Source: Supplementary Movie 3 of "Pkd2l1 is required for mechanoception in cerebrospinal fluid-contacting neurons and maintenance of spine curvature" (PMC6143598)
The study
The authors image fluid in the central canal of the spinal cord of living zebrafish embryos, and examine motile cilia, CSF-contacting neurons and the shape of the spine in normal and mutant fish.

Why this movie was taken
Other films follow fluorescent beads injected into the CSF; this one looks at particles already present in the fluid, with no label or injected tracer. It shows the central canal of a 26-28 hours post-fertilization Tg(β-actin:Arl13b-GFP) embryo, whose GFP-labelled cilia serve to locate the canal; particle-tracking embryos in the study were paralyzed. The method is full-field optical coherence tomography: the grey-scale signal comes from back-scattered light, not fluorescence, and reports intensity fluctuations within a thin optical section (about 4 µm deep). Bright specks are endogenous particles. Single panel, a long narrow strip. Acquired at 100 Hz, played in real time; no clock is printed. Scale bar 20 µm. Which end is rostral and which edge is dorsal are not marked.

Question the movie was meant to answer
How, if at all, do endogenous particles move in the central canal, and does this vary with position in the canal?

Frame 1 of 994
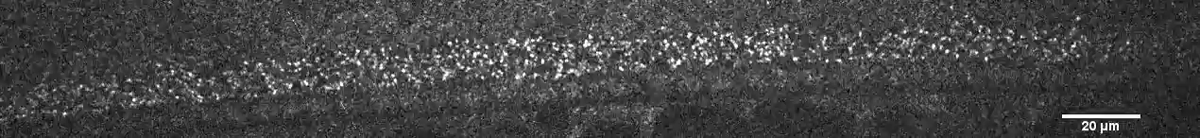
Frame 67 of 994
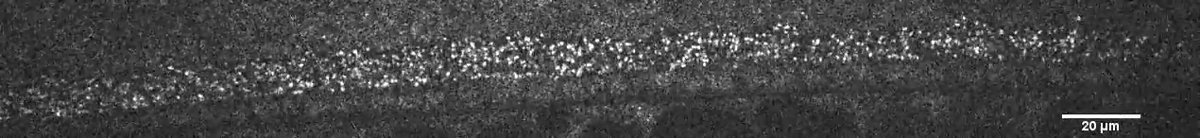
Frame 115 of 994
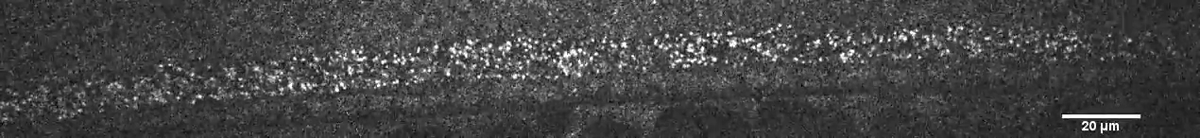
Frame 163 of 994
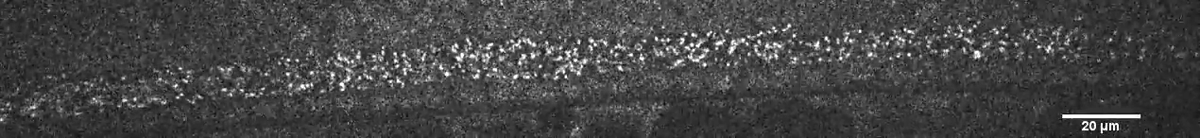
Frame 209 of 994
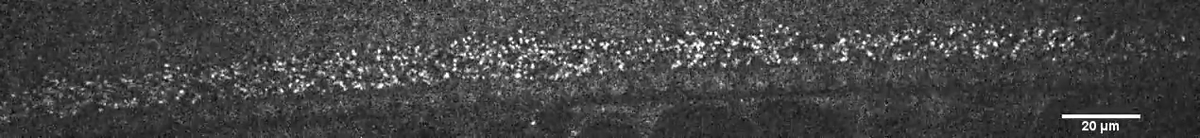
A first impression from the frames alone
A fixed ventral doublet stays bright for nearly 10 s in a signal that should report only fluctuation. Seen: one speck, often resolved as two about 1-1.5 µm apart, recurs at the same ventral site in almost every sampled close-up from start to end, while specks around it are replaced. A free particle would diffuse micrometres away in this time. Inference: the contrast comes from intensity fluctuation, so a perfectly still scatterer should be weak. The doublet is therefore probably anchored but vibrating or internally active, for example a ciliary base and shaft, a vesicle tethered to a cilium, or organelles in an apical process of a floor-plate cell or CSF-contacting neuron. Its longevity separates it from the short-lived wall specks.

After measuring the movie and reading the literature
Fixed twinkling spots line the canal floor
In one fish embryo, the spot that stays bright for ten seconds is real but not special: it is one of about 35 fixed bright points spread over 33 cells along the floor of the spinal canal, and these may be the lower parts of cilia, though this film cannot prove it.

What could not be tested comes first. This is one embryo and the paper's only FF-OCT film. No GFP image of the plane is available, and each frame is already a standard deviation over a group of raw images, about seven by frame count and noise correlation. The proposed spectral and registration tests therefore cannot decide what the spot is or whether it beats.

What is seen is firm. Along the ventral wall, straight vertical tracks run through the whole film, while particles a few micrometres away slant and vanish. The likeliest match to the reader's doublet is three points about 1.3 µm apart in unchanged pixels, bright in 89-97% of frames against a lumen median of 24%.

It is not exceptional. The time average shows a row of such points along the wall: 35 spots, at least one on 26 of 33 floor-plate cells, with 3 and 6 in equal bands shifted into the lumen or dorsal half. In single frames the dense moving particles hide the row.

The row follows the cells. Nineteen of 33 cells have exactly one spot, where 11.9 are expected by chance (p 0.01), and 21 of 35 spots lie in the caudal 40% of their cell against 11 in the rostral 40% (circular p 0.01). Both effects are similar at a looser threshold and fall to p 0.06-0.08 at a stricter one. Seven of nine elongated wall features lean to the right, none to the left; the flow marks right as caudal. Known floor-plate basal bodies dock posteriorly and ventral cilia lean caudally. I infer ciliary bases, proximal cilia or attached material, at 55%.

Three measurements give no support. Spots show no distinctive spectral peak. Base and tip of four leaning rods do not flicker together. The least saturated spots have CVs of 0.20-0.44, less steady than a simulated ciliary oscillator (0.05-0.14), and tissue noise alone gives 0.20. Beating is thus unproven. Still scatterers (20%) and vesicles or matrix stuck to the wall (18%) remain open, though shared vibration is unlikely because distant spots flicker independently.

The paper reports only moving particles; Fig. 1g and 1h hold unmarked wall specks and faint vertical bands. The nearest paper, PMC6989091, measured these cilia with GFP and describes its FF-OCT images as vesicles. What is left as new is the label-free sighting of the row, with a practical warning that near-wall kymographs contain fixed signals. Raw 100 Hz images with Arl13b-GFP of the same plane would settle it.

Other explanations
(a) Still but strong scatterers (centrioles, apical junctions, non-beating cilia) made visible by residual instrument vibration or noise: 20%. For: floor-plate tissue is faintly visible with a stable pattern (half-half r 0.91); caudal bias fits a centriole equally well; spot CV does not show an oscillator. Against: distant spots do not flicker together (mean r 0.004).
(b) Vesicles or secreted matrix stuck to the wall, jostled by flow: 18%. For: the fluid is full of vesicles and the reader's site has three points; 7 of 33 cells have two or three spots. Against: even spacing by cell and caudal bias; slow jiggling alone should flicker more than most sites do, although x 396 (0.44) fits it. Material stuck to cilia cannot be separated from cilia here.
(c) Apical processes of CSF-contacting neurons: 5%. Against: one spot per large floor-plate cell is the commonest case (19 of 33). No neuronal label here.
(d) Successive free particles: under 1%. Kymograph and near absence of dark gaps.
(e) Camera or optical fixed pattern: under 1%. Spots follow the curved wall; the scratch does not.

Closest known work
PMC6989091 (eLife 2020, passages opened): nearest. Same group, canal and FF-OCT method; its Fig. 8D and Video 13 show FF-OCT of the canal, described only as vesicles (caption and text read; figure and video not viewable here). Same: ventral cilia, caudal lean (62.6 degrees, 5.8 µm, about 38 Hz). Differs: cilia measured by GFP; no fixed wall spots described in the passages read.
PMC11393834 (review, opened): floor-plate basal bodies dock at the posterior membrane, citing Donati 2021 (not opened). Differs: labelled centrioles.
PMC10617989 (opened, keyword search empty) and PMC9122094 (FF-OCT review, opened, no match for cilia or zebrafish). Search results in checks: abstracts only, none describes this case.
Left as new: only the label-free sighting of a per-cell row of fixed spots in FF-OCT; the biology it would reflect is known.

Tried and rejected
Power spectra at 50 Hz: peak-to-median ratios for spots (median 11.5) are no higher than for lumen (16.6); uninformative because of the standard-deviation window and halved sampling. Inferring periodic beating from steadiness: rejected, since saturation, compression and tissue-noise CV of 0.20 overlap the spot values and the least saturated spots are less steady than the simulated oscillator. Base-tip correlation along rods: none in 4 of 4. First flow estimate by cross-correlation was dominated by fixed spots; replaced by structure tensor, whose near-wall values are still biased by them. Doubtful cell borders (x 409, 647, 853) dropped as a check: results unchanged or slightly stronger. Movie 1 (top views at separate depths) cannot be registered to this side view; Movie 2 shows a few stuck beads, not a regular wall row.

